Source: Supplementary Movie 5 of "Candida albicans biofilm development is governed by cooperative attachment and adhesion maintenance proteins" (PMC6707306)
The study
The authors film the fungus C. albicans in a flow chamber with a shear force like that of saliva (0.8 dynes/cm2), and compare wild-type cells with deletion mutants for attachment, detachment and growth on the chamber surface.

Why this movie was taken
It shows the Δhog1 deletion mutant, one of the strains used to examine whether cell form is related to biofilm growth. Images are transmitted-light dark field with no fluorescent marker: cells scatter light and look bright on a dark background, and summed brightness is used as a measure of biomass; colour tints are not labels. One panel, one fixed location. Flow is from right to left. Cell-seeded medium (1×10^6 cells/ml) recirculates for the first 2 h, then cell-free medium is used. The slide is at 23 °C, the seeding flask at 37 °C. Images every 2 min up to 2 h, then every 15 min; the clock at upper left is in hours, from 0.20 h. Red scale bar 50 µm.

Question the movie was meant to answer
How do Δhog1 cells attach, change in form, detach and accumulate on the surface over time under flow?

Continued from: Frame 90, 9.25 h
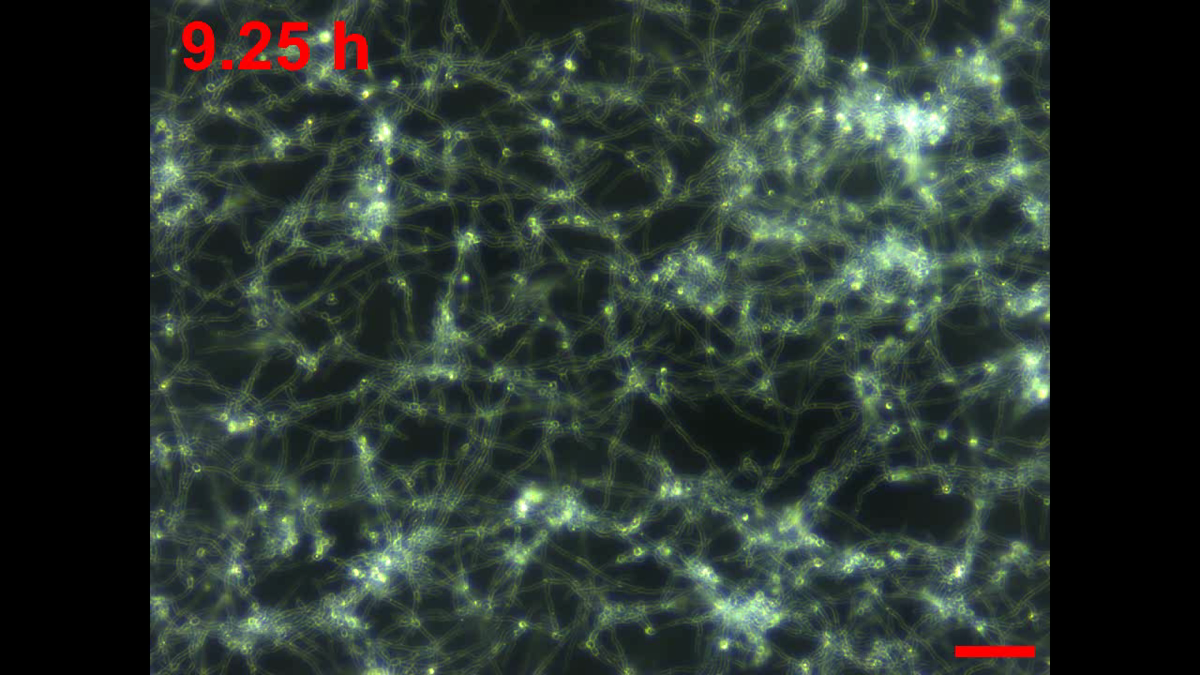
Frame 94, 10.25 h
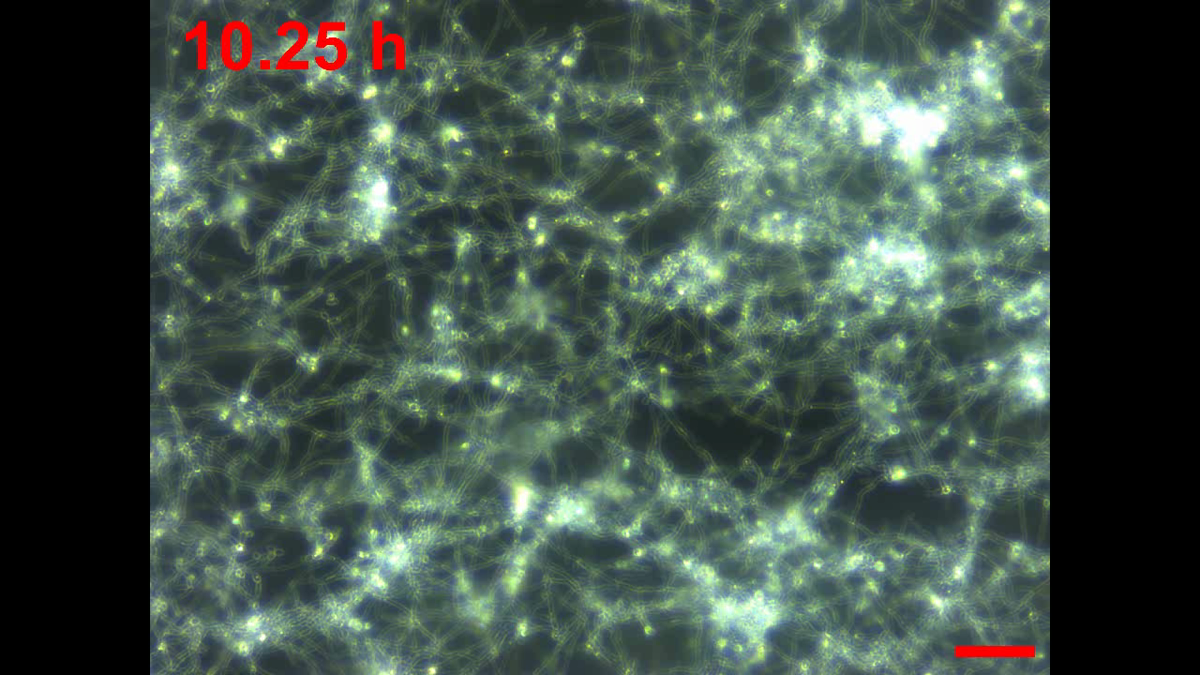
The mutant biofilm is now building upward by two processes: abrupt rearrangement and slower thickening. Between 9.25 and 9.50 h, a bright lower clump reshapes into a compact tuft, while the small group beside it becomes an elongated strand. A nearby tapered tuft shortens, and a bright patch farther downstream is largely lost. Diffuse masses also appear over the middle of the mesh and then stay. These changes are too fast for growth alone; drag probably shifted loosely held upper cells, and the mesh may have caught drifting fragments. The underlying hyphae mostly keep their places, so the basal layer holds better than material stacked on it.

From 9.50 to 10.25 h, the new arrangement largely persists, and the main upstream clumps brighten steadily, consistent with hyphal growth and added cells. The two large lower gaps remain open. Rising haze brightens even those gaps, so summed light increasingly overstates biomass.

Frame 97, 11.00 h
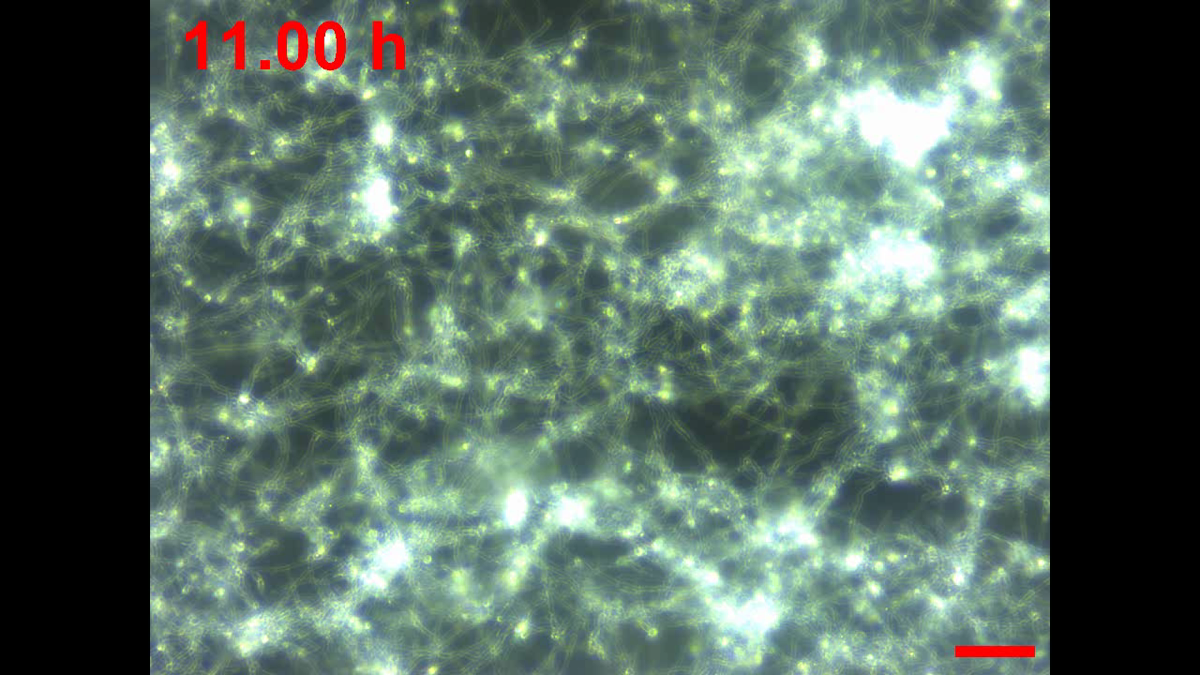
The mutant biofilm keeps thickening in place, with no large rearrangement or detachment like the one near 9.50 h. The main upstream clumps hold their positions under drag while their bright cores widen, and the two cores of the upper clump merge by 11.00 h. Continued tip growth, branching and added yeast-like cells probably pack more scattering walls into these mounds. The compact lower tuft also persists and broadens, so the material reshaped earlier has withstood the flow for over an hour, though how firmly it is held cannot be judged.

Most brightening comes after 10.50 h and includes the open gaps, too widespread and quick for growth alone; haze from upper layers or an illumination change may contribute, and the saturated clumps no longer report biomass reliably. Basal hyphae blur but largely stay traceable. The middle gap is crossed by fine hyphae, whereas the gap nearer the upstream edge remains mostly open, so lateral filling still lags behind thickening.

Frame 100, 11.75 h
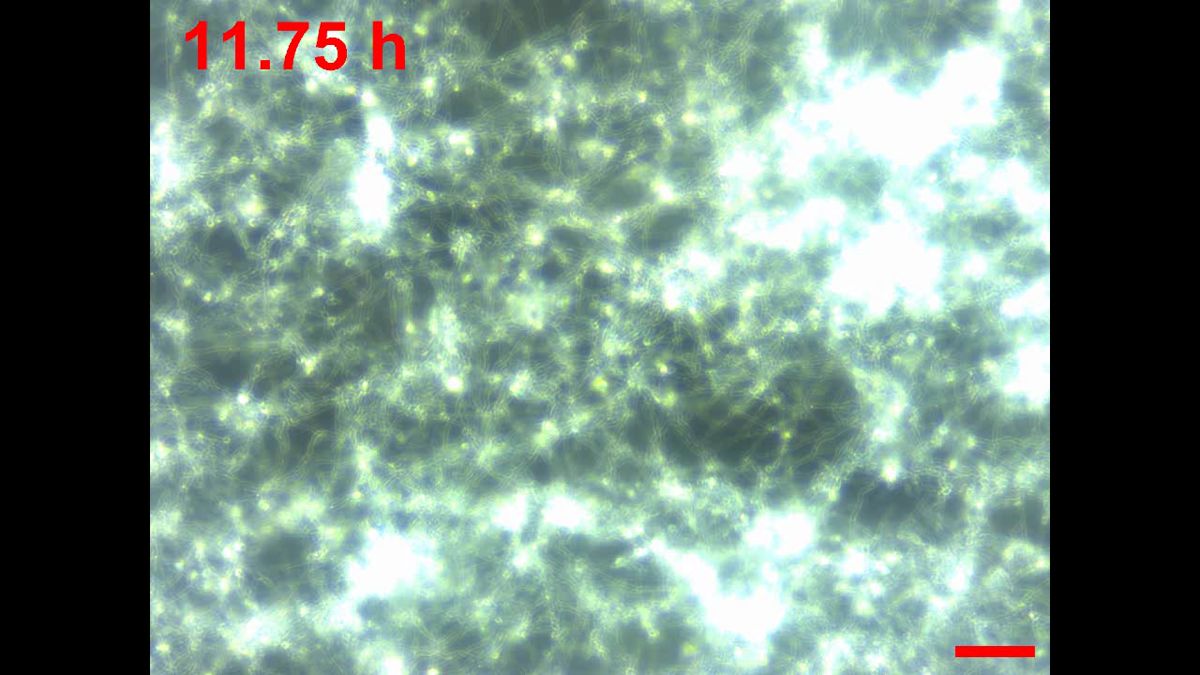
The mutant biofilm keeps thickening on its established mounds, and its upper layers are again being rearranged. The upper upstream clump widens steadily and joins the smaller mass toward the upstream top corner by 11.50 h. Patches downstream of the two main clumps then brighten strongly by 11.75 h. This spread from existing mounds fits continued filament growth and budding, though the general rise in light, even over sparse areas, and saturation exaggerate the gain.

Between 11.25 and 11.50 h, the compact lower tuft loosens, the strand beside it loses much of its length, and a diffuse mass above it fades, while another appears beside the downstream clump. Drag probably shifted or removed weakly anchored upper material.

Basal hyphae crossing the middle gap stay in place, and both lower gaps persist. Local loss has not opened the mesh, and the mutant still builds upward faster than it fills its gaps.

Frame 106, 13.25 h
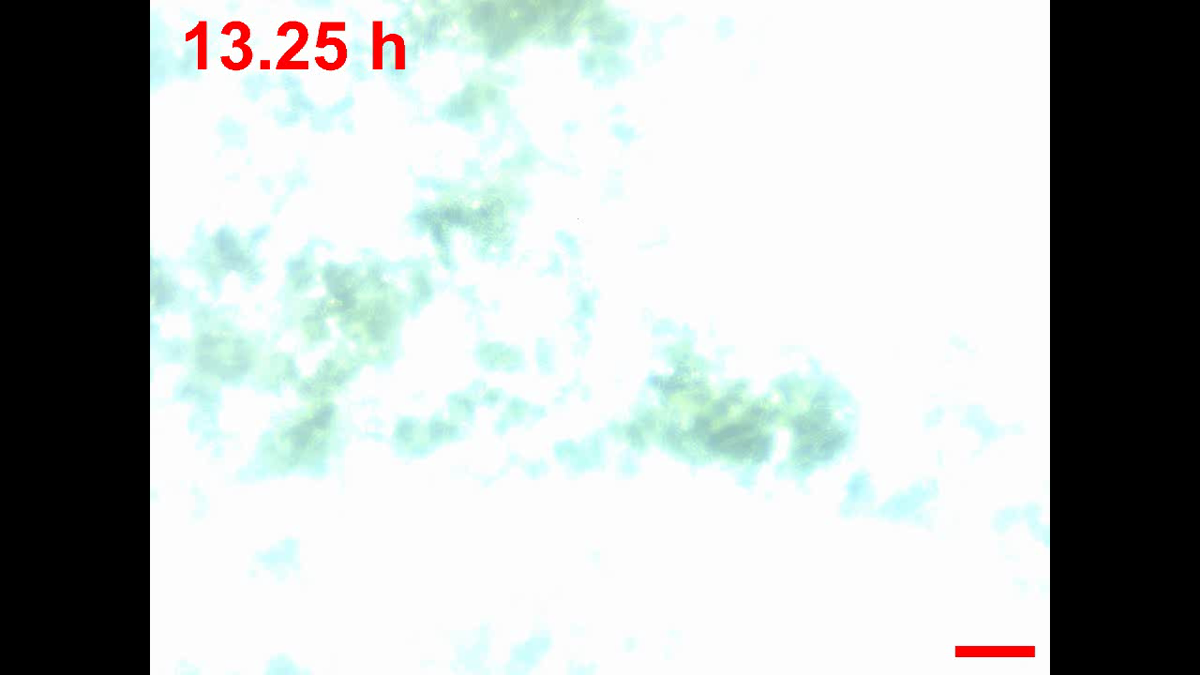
The mutant biofilm is probably still thickening by hyphal growth and budding, but its scattered light now exceeds what the camera can record. The rise is steady, without abrupt jumps: saturation spreads outward from the established upstream mounds, which merge by about 12.50 h, and from the lower clumps, which join into a continuous band by 12.75–13.00 h. By 13.25 h only the middle gap and sparser downstream patches remain below saturation.

This order fits growth from older mounds, but a general rise in light would also saturate the densest regions first. The more open gap nearer the upstream edge whitens before the hypha-crossed middle gap, so glare from surrounding biofilm probably contributes more there than local filling. Hyphae in the middle gap stay recognisable until about 13.00 h, showing that some basal network holds under drag. No large section visibly opens, but smaller losses within saturated areas would be hidden, and brightness no longer measures biomass there.

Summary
Biofilm growth here depends on attachment, filamentation and cohesion outweighing drag-driven loss. From 0.20 to 0.70 h, Δhog1 cells settled as yeast-like singles and budded pairs, rising from about 16 bodies to nearly 80, and some passing cells stuck to residents. Probable germ tubes were lengthening on anchored cells by 0.9–1.1 h, and by 2.00 h more than 200 bodies were attached, including flocs that arrived already filamentous. After seeding ended, growth took over: by 5.25 h hyphae ran in many directions and linked neighbours, and by 8.00 h they formed a connected mesh. From about 9.25 h the mesh thickened mainly over established clumps. Abrupt changes at 9.25–9.50 and 11.25–11.50 h shifted or removed upper material while basal hyphae mostly held. Continued filament growth, added round cells and recaptured fragments probably built the mounds. By 13.25 h saturation hid most of the structure, and by about 14 h all of it, so late biomass and small losses cannot be judged.

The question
Attachment is clear: Δhog1 cells land mostly yeast-like and most stay put (0.20–0.70 h). The change in form is also clear: residents filament from about 0.9 to 2.0 h and are hyphal by 5.25 h. Detachment is seen only as local events: an elongated pair lost by 0.33 h, a tufted group by 5.75 h, a row by 6.75 h, and upper material near 9.50 and 11.50 h. No wholesale loss is visible. Accumulation is convincing through 10.25 h, but brightness overstates it increasingly. The companion movies sharpen this. Wild-type cells covered slightly more surface at 2.00 h (about 8% against 6%), stayed yeast, and fell to about 5% by 8.00 h while Δhog1 closed into a mesh. Hyperfilamentous Δsfl1 also filled its field, whereas Δefg1 was nearly cleared by 17.75 h. One field per strain is correlation, but an earlier flow study also found that reduced detachment, not faster attachment, chiefly explains the larger Δhog1 biomass (PMC5715965). Filament form is probably not the only route to retention: rapamycin-treated wild type kept and slowly added cells without forming a hyphal mesh.

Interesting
Hyphae elongated for hours on a 23 °C slide, one at roughly 13 µm/h, while wild type in the same set-up only budded. Relaxed filamentation control without Hog1 is therefore likely, and surface contact may help trigger it; flask priming probably explains only the cells that landed with tubes. A HOG1-restored strain, seeded from 23 and 37 °C flasks, would test this.

Cells held the surface better than they held one another: clumps spread at 1.03–1.07 h, and later upper layers shifted over a largely stable base. Weaker cell–cell than cell–surface adhesion could explain this, with moderate confidence, although upper cells also meet faster flow. Stepped shear with confocal imaging, using adhesin mutants, would test it.

Round cells accumulated along hyphae after about 8 h. They may be lateral yeast that could seed dispersal, or recaptured cells; confidence in either is low. Tracking sparsely labelled cells at high magnification, while sampling the outflow, would distinguish budding from capture and show whether yeast are released.

